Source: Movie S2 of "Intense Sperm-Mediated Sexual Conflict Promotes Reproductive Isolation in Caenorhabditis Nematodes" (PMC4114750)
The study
The authors mate hermaphrodites or females of several Caenorhabditis species with males of the same or another species. They measure offspring number and survival, and look at where the transferred sperm are inside the mated animals.

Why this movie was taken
It looks at individual sperm cells inside a C. briggsae hermaphrodite that had been mated with a C. nigoni male. It is a single-panel differential interference contrast (DIC) time-lapse with no fluorescent marker; grey relief shows differences in optical density, not a specific molecule. The region discussed is the distal gonad. White arrowheads in the opening frames mark three cells that the authors identify as sperm; later a lone arrowhead marks the one they follow. The methods say animals were mounted on agarose pads and immobilised with sodium azide for imaging. Each frame step is one second according to the caption; many frames in the file are repeats (about 28 distinct of 215). No clock is visible and no scale is given.

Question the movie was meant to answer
What, if anything, do the marked cells do over time in this part of the gonad: do their position or shape change, and if so how?

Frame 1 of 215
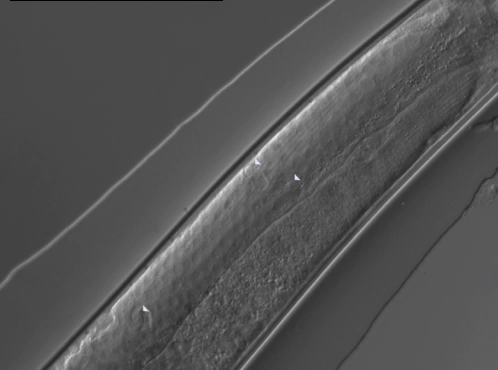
The distal gonad of this *C. briggsae* hermaphrodite is packed with germ cells, whose evenly spaced round nuclei give the honeycomb relief along one side of the body. In *Caenorhabditis*, these germ cells sit around a shared cytoplasmic core, the rachis, enclosed by thin somatic sheath cells. They proliferate near the distal tip, enter meiosis, and mature into oocytes around the bend. The coarsely granular tissue alongside is probably intestine.

Sperm do not normally belong here. After mating, they crawl from the uterus to the spermathecae, where they wait for oocytes. Nematode sperm have no flagellum; they crawl on a pseudopod driven by assembly and disassembly of major sperm protein (MSP) filaments. To reach the distal arm, the sperm would have had to pass the spermatheca and travel up the gonad past the oocytes.

Yet the authors mark three cells as sperm among the germ cells, two near each other and one well apart along the arm. DIC alone cannot show that they came from the *C. nigoni* male. The germ-cell array around them still looks largely orderly. One frame cannot show whether these cells are stranded or crawling. Azide stills the worm's muscles by blocking respiration and might also slow the sperm, so lack of movement would be hard to interpret.

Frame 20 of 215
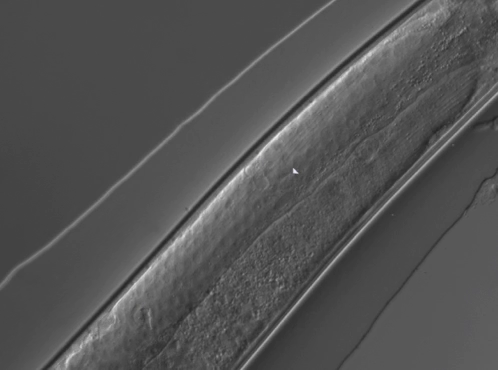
The followed sperm is probably already crawling. The image advances by only one real step here, yet the authors' arrowhead, now on the sperm closest to the intestine, shifts by about two-thirds of a germ-cell spacing, away from the intestine and toward the body wall. The worm as a whole slips by less than a tenth of a spacing, so drift cannot account for it.

The tissue itself supports the marker. A dark gap and a bright edge beside the arrowhead rearrange, while ordinary germ cells a few cell widths away look the same as before. Something is therefore moving or reshaping just there, although no complete cell outline or pseudopod can be made out. If it is crawling, MSP filament assembly is probably pushing its front forward.

The germ cells, the gonad edge and the neighbouring intestine hold still, as expected if azide has stilled the body muscles. The curved outline near the body-wall site stays in place. At the distant site, a long thin ridge lies beside a rounded body and does not travel.

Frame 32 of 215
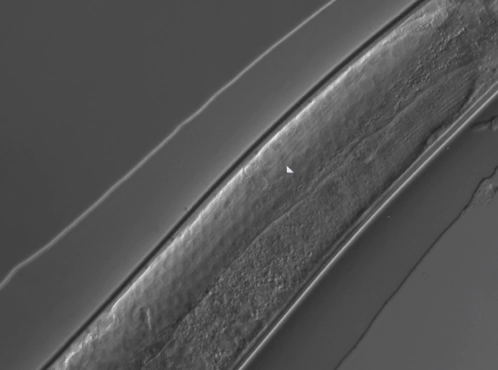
The followed sperm advances again, by roughly half a germ-cell spacing, mostly toward the body wall and slightly along the arm toward the distant marked site. All of this comes in one new step; the images before it repeat a single time point and do not show the sperm pausing. The whole worm slips by only about a tenth of a spacing in that step, in a similar direction, so drift accounts for little of the shift.

The cell borders beside the arrowhead change again while the surrounding germ cells keep their form. A bright edge that ran from the arrowhead back toward the distant site breaks up. That local change is independent of the marker and fits a cell body moving through, although the sperm's full outline and any pseudopod stay unresolved.

If the sperm is crawling, MSP-driven motility persists despite azide, perhaps on remaining ATP. The curved outline near the body wall and the ridge at the distant site hold their place and strength, so those cells show no comparable movement here.

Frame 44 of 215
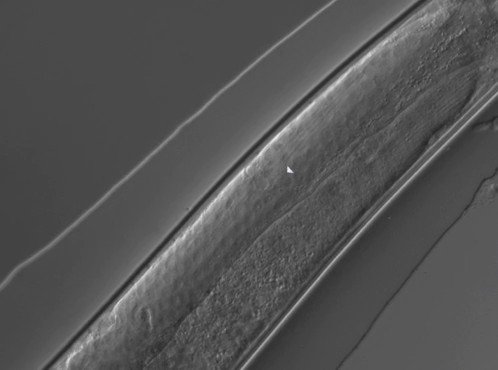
The followed sperm makes no measurable headway here, but it is probably not inert. The authors' arrowhead keeps its place once the slight slip of the worm is allowed for, and only one new one-second step has elapsed. In that step, the shading just beside and behind the arrowhead still rearranges, into a rounded darker patch about one germ cell wide, while germ cells nearby look unchanged.

A crawling sperm could hold its front still while its cell body reshapes or its pseudopod re-forms its grip. A single step is too short to call that a pause, and no pseudopod is resolved.

The distant marked cell shows no clear change: its long thin ridge keeps nearly the same length, angle and position beside the rounded body. The curved outline near the body wall also stays put, and the germ-cell array around them remains orderly. Activity in this interval is therefore confined to the followed sperm's path.

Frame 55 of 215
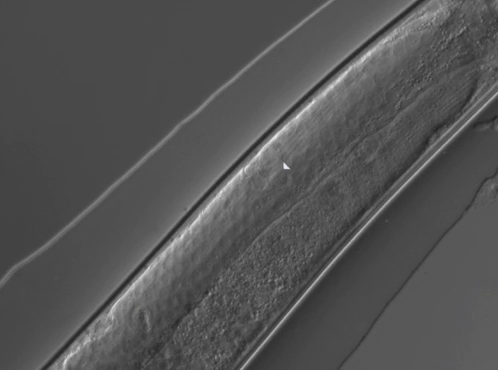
The followed sperm is moving again, across the germline toward the body wall. Its arrowhead advances about a third of a germ-cell spacing in a single step, after slippage of the worm along its length is allowed for.

A dark rounded body about one germ cell wide now stands out just behind the arrowhead, flanked by a bright band on the side nearer the body wall. This could be the sperm's cell body with its edge, or a space between the sperm and its neighbours. The relief along this path changes several times more than that of most nearby germ cells, so a focus shift does not explain it. No pseudopod can be made out, and MSP-driven crawling between the germ cells or through the rachis remains the likely engine.

The distant marked cell may be starting to change shape: its ridge loses strength and bends slightly at one end, toward the rounded body beside it. The worm slips unevenly in this step, so that is tentative. The curved outline against the body wall stays in place.

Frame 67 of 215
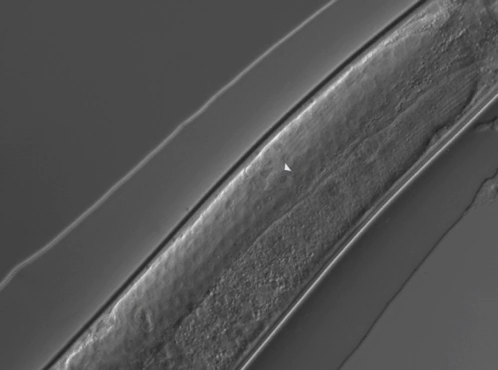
The followed sperm makes no clear headway in this single one-second step, but it or the cells touching it keep reshaping. The arrowhead shifts by less than a tenth of a germ-cell spacing after drift is removed. Over the same step, the dark rounded body behind it shrinks and moves slightly toward the body wall, and the bright band ahead of it reshapes.

These borders change far more than the germ cells farther along the arm, whose nuclei keep their contrast, so a general focus shift is an unlikely cause. The sperm may be drawing its cell body forward as MSP filaments assemble and disassemble in the pseudopod, or a space may be closing behind it. The cell cannot be outlined well enough to choose.

At the distant site, the ridge grows fainter and broader without travelling, which continues its slight change of form. The curved outline against the body wall persists, and the neighbouring germ cells stay in order.

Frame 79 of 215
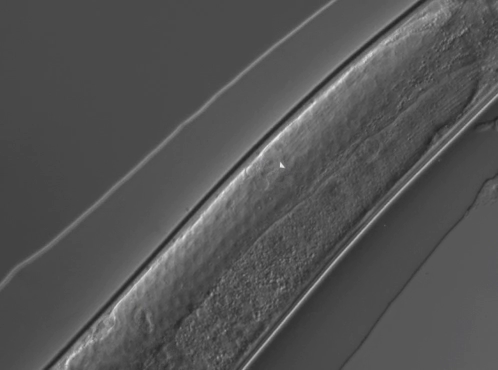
The followed sperm has gained ground again, mostly across the germline toward the body wall. Its arrowhead moves by about half a germ-cell spacing or slightly more in one step, after images that repeat. The germ cells and intestinal edge barely shift, so drift cannot explain it. The dark rounded body behind the arrowhead shifts the same way and shrinks further, and the main area of altered borders now lies closer to the wall. The advance therefore shows in the tissue as well as in the marker, although the redrawn arrowhead leaves the exact distance uncertain.

The speed looks too high for one second. Germ cells in related worms are several micrometres apart, so this would be roughly 2–3 µm per second, whereas *C. elegans* sperm in the uterus average 8.6 µm per minute (PMC3561059). The true interval between images may be longer than a second, or these sperm may be unusually fast.

No pseudopod is resolved, so MSP-driven crawling remains an inference. Neighbouring germ cells stay in order. The distant ridge begins to take a slightly bent shape but does not travel.

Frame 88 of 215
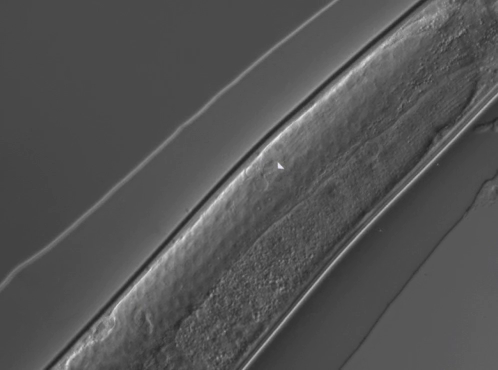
The followed sperm makes little headway in the single new step here, at most about a fifth of a germ-cell spacing, mostly toward the body wall. The arrowhead is redrawn larger, so its placement alone could account for that.

The cell borders around the sperm still change. The dark patch behind it shrinks again, and a second dark patch becomes clearer ahead of it, between the sperm and the body wall. The sperm may be reshaping as it enters that space, or a neighbouring cell may be yielding to it. Two small round structures among the germ cells, each a dot inside a darker disc and so probably nuclei with their nucleoli, keep much the same contrast. A focus change is therefore a poor explanation for the changes around the sperm.

At the distant site, the ridge now has a gentle S-bend, with one end leaning toward the rounded body beside it, but it stays in place. The germ-cell array remains orderly. Movement of the sperm in depth cannot be excluded.

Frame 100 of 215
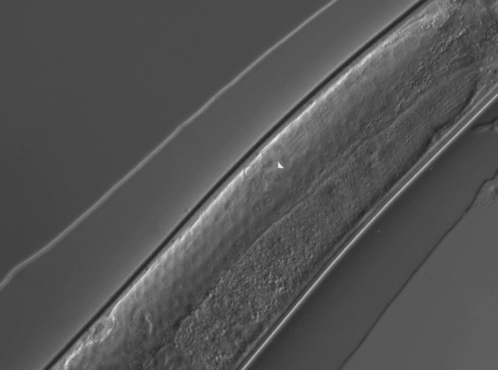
The followed sperm shows no measurable advance in this interval, which again contains only one new step. Its arrowhead keeps almost exactly the same place, still short of the body wall, while the worm slips very slightly. Together with the previous step, this makes two steps with little or no progress. The sperm may be gathering itself between advances, as a crawling cell can while its MSP-filled pseudopod re-forms its grip, or it may be moving in depth, which this view would miss.

Its surroundings are not fully still. Cell borders ahead of it, toward the body wall, keep changing modestly, while those at the start of its path have almost settled. That shift of activity toward the wall fits a sperm that has already left the place where it was first marked.

The curved outline near the body wall and the small round nuclei keep their contrast. The ridge at the distant site holds its S-bend and its place, and the germ-cell array stays orderly, so nothing here shows lasting disruption of the neighbours.

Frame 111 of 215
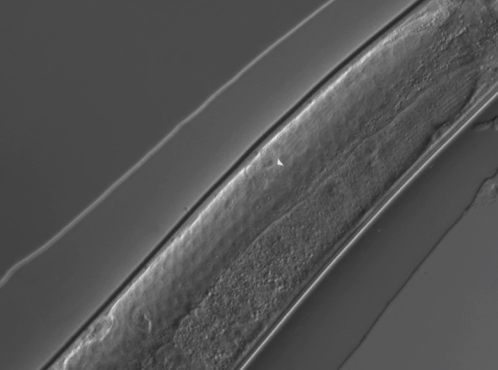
The followed sperm makes at most a slight advance in the one new step here. Its arrowhead shifts by about a third of a germ-cell spacing toward the body wall, but the worm slips in much the same direction, and only about half of that shift is left to the sperm itself. With the two steps before it, this makes three in a row with little net progress.

The sperm is nevertheless active. Between the arrowhead and the body wall, a dark rounded patch deepens and gains a bright rim, and the borders around it change more than those elsewhere in the germline. The small round nuclei farther along keep their contrast, so this is a local event. The sperm's cell body may be reshaping or squeezing into this space before it moves on; the patch might equally belong to a germ cell being pressed.

At the distant site, the ridge bends more strongly and one end leans toward the rounded body beside it, again without travelling. No pseudopod is resolved, and the germ cells stay in order.

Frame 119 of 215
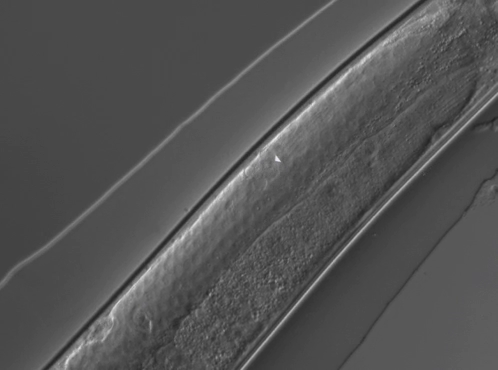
The followed sperm has resumed its advance toward the body wall after three steps with little progress. Its arrowhead moves by about half a germ-cell spacing, while the worm slips slightly the other way, so drift cannot account for it.

A rounded cell outline now takes shape directly behind the arrowhead. A bright arc curves away from the marker, and the dark patch seen earlier becomes a round body with a pale centre. Together they bound a cell about two germ-cell spacings across. It is the clearest candidate so far for the sperm itself, although it could include a neighbour being pressed aside. Its borders change about ten times more than most of the germ cells nearby, which makes a focus effect unlikely.

Slow and faster phases like these fit a cell crawling through crowded tissue, where MSP assembly would push the front forward and the cell body would follow once a path opens. That mechanism is a guess, because no pseudopod is resolved.

The distant marked cell also changes shape: its long bent ridge shortens by about a third, to a brighter, straight segment beside the rounded body. It does not travel.

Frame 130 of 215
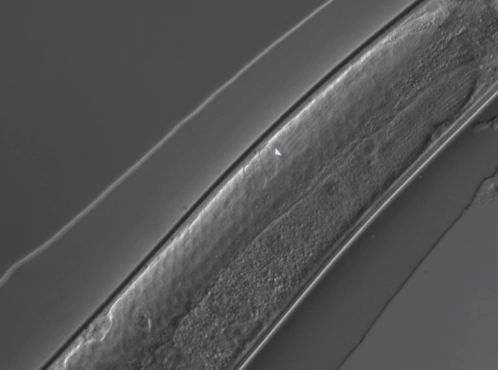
The followed sperm advances again, by about half a germ-cell spacing after drift is allowed for, obliquely toward the body wall and along the arm, away from the distant marked site. Two successive advances support renewed crawling over jostling.

The cell behind the arrowhead is better defined. The bright arc along its inner side strengthens and lies slightly closer to the body wall than before, and a dark line now runs inward from the wall along its other side. Together they enclose a tapered cell with a round dark interior. The rear border closing up while the marked front moves on is what a sperm drawing its cell body forward would show. Most germ cells nearby hardly change, and the older curved outline near the wall keeps its place, so this is not a general change of focus. A germ cell compressed against the wall could give similar borders, and no pseudopod is resolved.

The distant cell keeps its short, bright ridge and its place, and the germ-cell array remains largely orderly. Only the followed cell shows sustained travel so far.

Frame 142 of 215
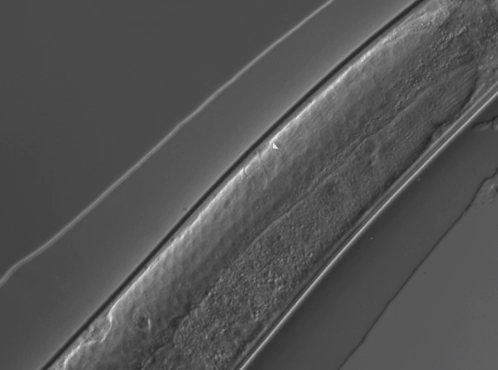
The followed sperm has advanced a third time in succession, bringing it to the gonad's outer edge beside the body wall. The authors' arrowhead moves by about two-thirds of a germ-cell spacing while the worm barely slips. The borders that change most now lie at the wall end of the sperm's path, and those where it started have settled, so the tissue itself records the same journey as the marker.

In *Caenorhabditis*, thin sheath cells and a basement membrane enclose the germ cells here. A crawling sperm reaching that layer could turn along it, stall, or push through it. The gonad edge beside the sperm, which had kept close to the body wall, now begins to bend inward in a small step, while the edge farther along the arm stays as it was. The sperm may be deforming the sheath, but no break is visible.

The bright border behind the sperm edges toward the wall, as a trailing cell body would, whereas the older curved outline beside it stays fixed and probably belongs to another cell. The distant cell keeps its short ridge and its place. Still no pseudopod is resolved, so MSP-driven propulsion remains inferred.

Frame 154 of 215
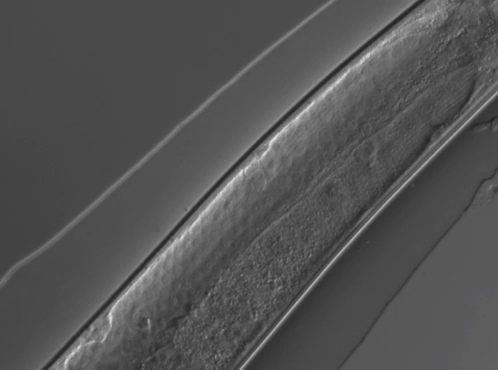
The followed sperm can no longer be placed with confidence, because the authors' arrowhead is gone. Losing the marker does not mean the sperm has stopped or left the gonad. A tapered cell with an oval dark interior still lies just inside the gonad edge where the sperm was last marked, bounded by the dark line on one side and the bright arc on the other. That may be the sperm, or the germ cell beside it.

At the same place, the inward step in the gonad edge is now clear and leaves a narrow space beneath the body wall. A sperm pressing on the sheath could shape this edge, and so could a sheath cell or the gonad's normal contour brought into view. The timing, just as the sperm arrived, makes the first worth taking seriously, but I see no clear break or escaping cell.

The distant cell keeps its short, bright ridge. Near it, a larger pocket between the gonad edge and the body wall has been deepening for some time and continues to do so. The germ cells between these sites hold still, and the curved outline near the body wall persists.

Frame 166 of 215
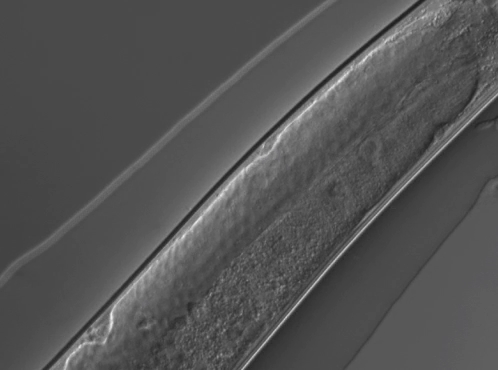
The sperm cannot be followed here, because the view has moved to a different depth in the worm: outlines outside the animal blur, the germ cells everywhere change relief at once, and two large round outlines, probably intestinal nuclei, come into clearer view. The tapered cell where the sperm was last marked fades, and at the distant site the short ridge gives way to a line lying across the arm. Sperm at separate sites would hardly all change within one step, so most of this is the new depth. The fixed curved outline near the body wall remains.

The inward step in the gonad edge looks deeper, with a textured space between it and the body wall. The larger pocket near the distant site also looks deeper. Both had begun to form before this change of view, the nearer one as the followed sperm arrived beside it.

A sperm pressing on or passing the sheath would fit, and heterospecific sperm can breach the reproductive tract and enter the body cavity in these worms (PMC6288822). Normal sheath contour sectioned at a new depth would also fit. I see no break or escaping cell, and the germ cells remain orderly.

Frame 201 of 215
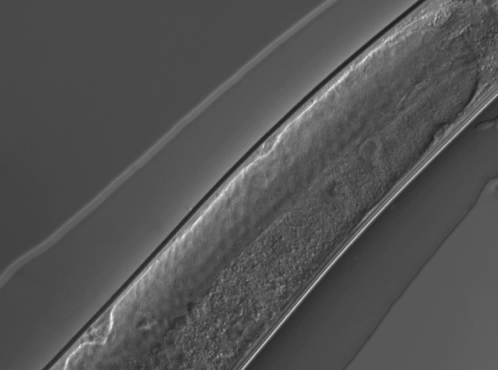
The gonad shows no detectable change here, and the sperm still cannot be followed without the authors' marker. The germ cells, the gonad edge, the curved outline near the body wall, the line across the distant site and the probable intestinal nuclei all keep their positions and shapes. The worm does not measurably shift either.

Both pockets along the gonad edge hold their form, with the same textured contents against the body wall. Earlier, the cells around the moving sperm changed at every real step, even when it made no headway. Complete stillness everywhere therefore suggests that this is the same moment held on screen, and it cannot be read as a sperm that has stalled, or as evidence that the pockets are stable features of the sheath.

Nothing here shows the sperm leaving the gonad, and its fate is unresolved.

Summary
The distal gonad of this *C. briggsae* hermaphrodite is an ordered array of germ cells, normally enclosed by somatic sheath. Male sperm normally go no farther than the spermathecae (PMC6288822), yet the authors mark three among these germ cells (frame 1). Nematode sperm crawl on an MSP-driven pseudopod, and that is the likely engine here, although no pseudopod is resolved.

The file holds only about 16 different images. At one second per step, the tracked part (frames 1 to 142) covers about 12 seconds and the whole movie little more than 15. The followed sperm travels three to four germ-cell spacings, about a quarter of the worm's width, across the germline to the gonad edge beside the body wall. It advances through frames 20–32 and 55–79, gains little through frames 88–111, and advances again through frames 119–142. The worm itself drifts by no more than about a fifth of a spacing per step. The marker is gone by frame 154, the view changes depth by frame 166, and the sperm's fate is unknown.

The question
The marked cells do not lie still. One clearly changes position: its arrowhead moves steadily toward the body wall (frames 1, 55, 79, 119, 142). The tissue confirms this without the marker, because the zone where cell borders change moves the same way, while germ cells a few cell widths off hardly change. A rounded, then tapered, cell outline appears behind the marker in frames 119–142. Active crawling is the best explanation.

Shape probably changes too. At the distant site, a long straight ridge (frame 32) bends (frames 79–111) and then shortens by about a third (frame 119), without travelling. Germ cells keep their contrast meanwhile, which argues against a large focus change, though slow drift in depth could contribute. The third cell, by the body wall, shows no clear travel. Frames 154–201 cannot show the outcome.

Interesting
1. The sperm looks too fast for one-second steps. With germ cells 4–5 µm apart (my assumption), it would average over 1 µm per second, roughly eight to ten times the 8.6 µm per minute of *C. elegans* sperm in the uterus (PMC3561059). Steadily moving labelled *C. nigoni* sperm in the companion movie, stamped every ten seconds, also cross the body about three to four times more slowly. The interval may be longer than stated, or these sperm may be unusually fast. I am moderately sure of the mismatch; time-stamped imaging with a scale would settle it.

2. The gonad edge bends inward just where the followed sperm arrives (frames 142–154), and a larger pocket deepens near the distant marked cell from early on (frames 32–166). Sperm may be straining or breaching the sheath, or slow drift in depth may be revealing normal contour. I have low confidence in a breach. Labelled sperm imaged in three dimensions with sheath and basement-membrane markers would test it, compared with same-species matings.

3. The sperm keeps moving while the body is still, reportedly under azide. Its motility may run on remaining ATP or glycolysis, or azide may penetrate poorly. I am confident of the movement and unsure of the reason. Labelled sperm tracked across azide doses and with a non-metabolic immobiliser would distinguish these.

